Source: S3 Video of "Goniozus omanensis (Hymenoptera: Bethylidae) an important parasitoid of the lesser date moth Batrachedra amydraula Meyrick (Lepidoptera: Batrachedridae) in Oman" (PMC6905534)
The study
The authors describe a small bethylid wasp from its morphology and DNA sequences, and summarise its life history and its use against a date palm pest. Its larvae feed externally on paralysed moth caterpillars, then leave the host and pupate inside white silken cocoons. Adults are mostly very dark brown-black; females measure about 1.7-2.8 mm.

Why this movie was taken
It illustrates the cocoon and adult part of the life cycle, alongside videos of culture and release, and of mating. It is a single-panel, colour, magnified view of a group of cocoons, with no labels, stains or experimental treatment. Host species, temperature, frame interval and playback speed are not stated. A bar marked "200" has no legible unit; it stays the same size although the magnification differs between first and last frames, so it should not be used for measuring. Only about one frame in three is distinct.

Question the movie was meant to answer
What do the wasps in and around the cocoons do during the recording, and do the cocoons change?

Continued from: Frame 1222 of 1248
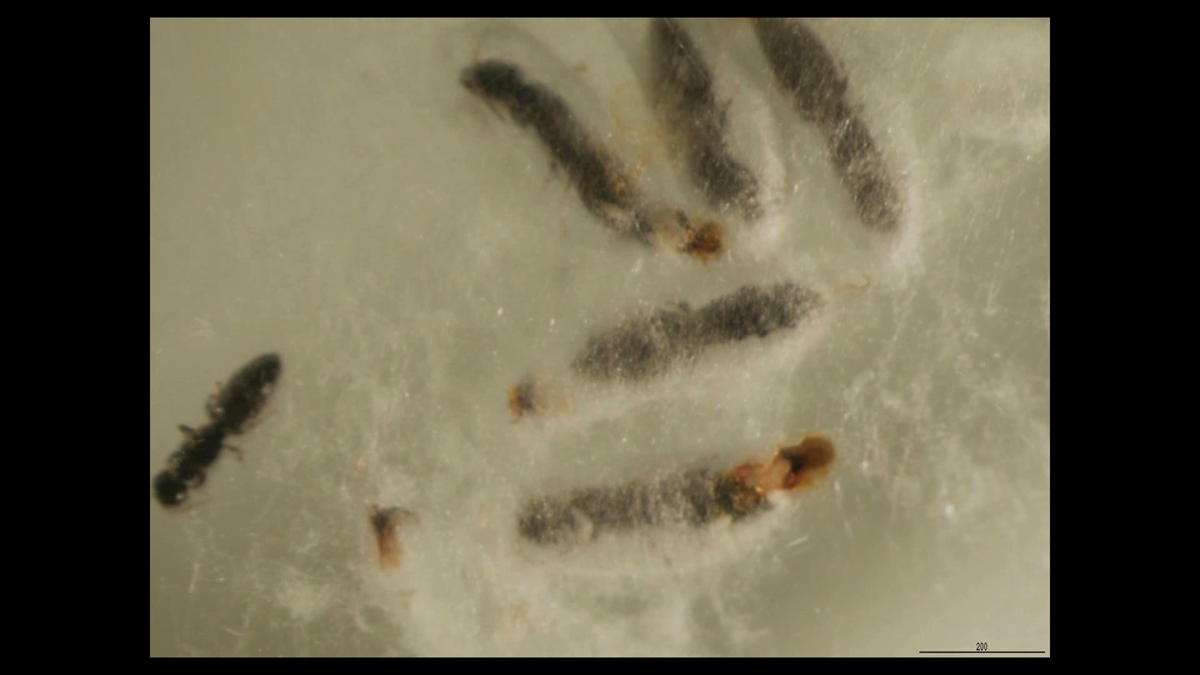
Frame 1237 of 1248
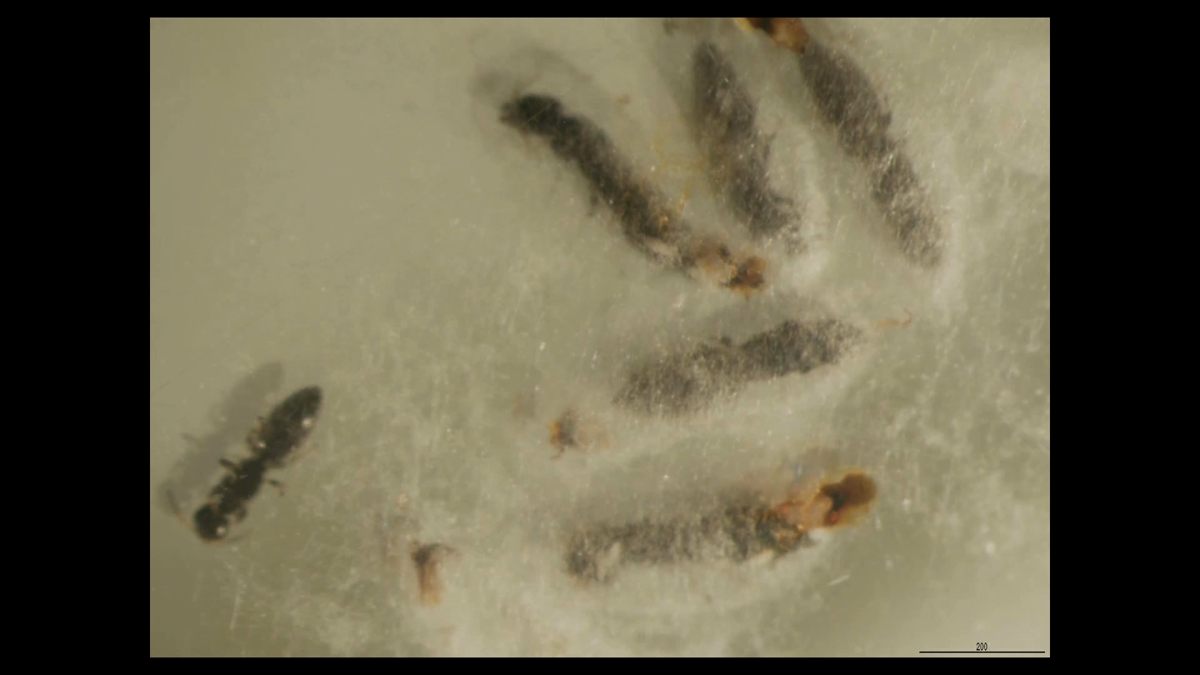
The brood shows little movement of its own in this brief interval, so the wasps stay enclosed, with small adjustments between bouts of work. The wasp under the thinnest silk is the most active: with its rear held at the waste, it spreads its antennae wide, one sweeping up along the inside of the silk and one hanging below the face, so it is still exploring the wall. The farthest occupant's front end probably draws back and dips very slightly: its rear moves only with the waste, while its head end looks a little shorter and more bent down. This fits flexing the neck at a working position against the silk, but overlapping views blur the outline. The doubled bodies are that overlap, not new adults.

Reframing brings the far ends of the middle and outermost upright cocoons into view, with dark or brown-orange masses, probably waste, beside them. The middle occupant's tapered end, probably its abdomen, lies there, which supports the reading that its head faces the lower end where it probed earlier. No antenna shows there now.

The hooked thread and the free adult hold position, and no exit or contact is visible.

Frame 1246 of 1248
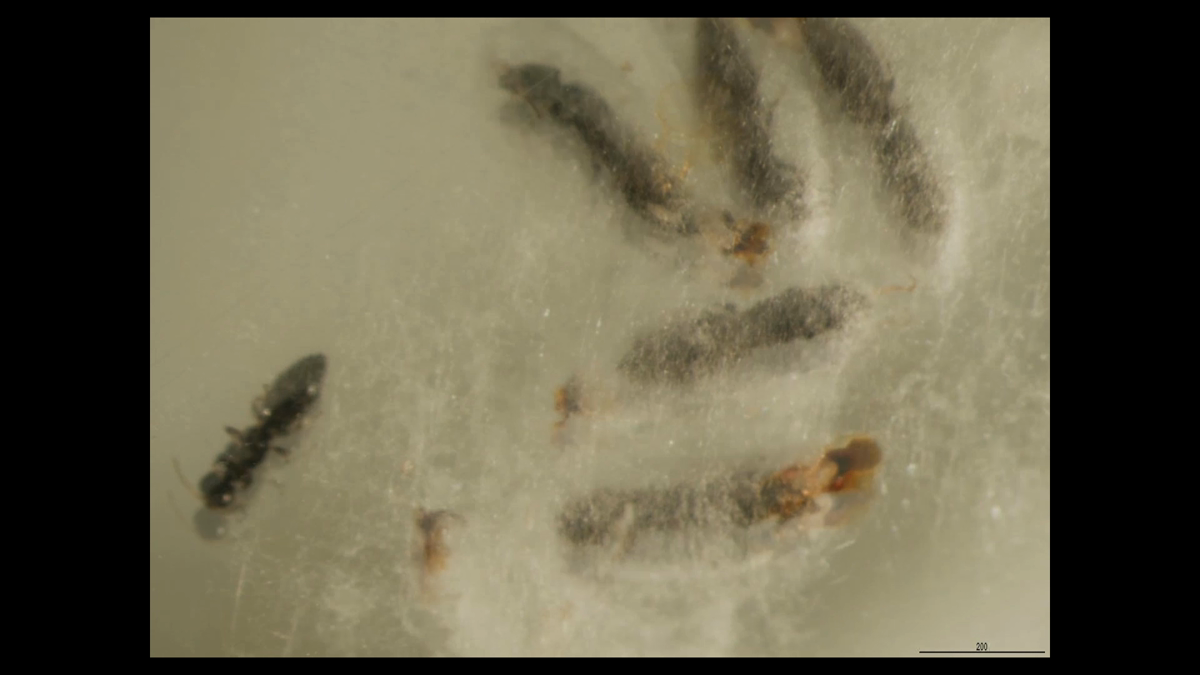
The recording nears its end with the brood still in its pre-emergence state: living adults working inside their silk, none of them out. The only likely movement is in the farthest occupant, whose forebody seems to reach forward again. Its blunt head end moves slightly away from the waste and comes more into line with the trunk, reversing the small dip of the last interval. The pale appendage now lies a little farther back along the body. This probably reflects neck or forebody extension against the silk, but overlapping views soften the outline and make its extent uncertain.

The wasp under the thinnest silk, its neighbours and the free adult shift together with the waste, so none clearly moves by itself, and the hooked thread stays fixed. Across the recording, repeated turning, reaching and withdrawal in three cocoons fit adults preparing to leave, while the outermost upright wasp and the one beside the hooked thread never moved. The farthest and middle upright cocoons probably have openings already, because heads or antennae came out of them and went back. One wasp parted its mandibles, but cutting of silk, complete emergence and contact between wasps were never visible.

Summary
Goniozus siblings pupate in separate silk cocoons, and each adult must then work its way out. Here three of five visible occupants are mobile adults, not quiescent pupae, flexing the neck and waist, rolling and reaching with antennae; the other two never move. The frame interval is unknown, so times are frame numbers. The wasp under the thinnest silk lifts its head (241–301), moves forward by under a tenth of its length (652–691), parts and closes its mandibles (694–709), then backs by about a seventh against the waste (763–817). The farthest occupant pokes what is probably its abdomen tip past a silk rim (1–52, 232–262, 313–361), reverses end for end (about 480–646), then twice puts the front of its head out there (724–763, 865–934). The middle upright occupant pulls back (112–133), bends its head (268–295), shifts toward its lower end (724–772), extends an antenna (from 889) and part of its head (1006–1063), then withdraws. The free adult walks until about 313, then mostly stands. No wasp leaves its cocoon. Changes shared by the whole group are reframing, magnification (about 1.5-fold between 350 and 470) or focus.

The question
The movie answers this largely. Enclosed wasps turn, roll, probe and withdraw: 480–646 show the reversal best, 652–817 the advance, bite and retreat, and 724–1075 heads appearing at two cocoon ends. The free adult walks early, later sweeps its antennae and pivots, and never visibly contacts a cocoon.

The cocoons show no definite change. The farthest and middle upright cocoons probably have small openings, because sharp, unveiled parts come and go beyond a silk rim. At the farthest cocoon this holds from the first frame; when either opening formed was not seen. Cutting of silk, complete emergence and mating were not visible. Thin silk, shifting focus and cropping hide small holes, so unchanged cocoons cannot be proved. Sexes are unknown.

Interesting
1. The farthest wasp reverses so that its head replaces its abdomen at the probable opening. Adults may be able to find or correct their exit end. The turn is nearly certain; its purpose is a guess. Placing adults in artificial tubes facing either way, with one end open, would test it.

2. Heads lie opposite the waste in three cocoons, although one wasp reached this orientation only after turning; a motionless hooked thread, possibly an antenna, lies opposite the waste in a fourth. Waste, or silk thickness at that end, might guide exit. Confidence is low to moderate. Recording exit ends in many cocoons, then moving waste or thinning silk, would separate these cues.

3. Neighbours differ in activity, and heads go out and come back. Adults may wait inside after opening the silk, perhaps because of age, sex or sibling cues, or because the hole is still too small. The two still wasps may be younger, resting or dead. The differences are clear, the causes unknown; disturbance or warming by the lamp could also provoke movement. Long recordings of sexed, age-matched cocoons, isolated or grouped, under dim and bright light would distinguish these.

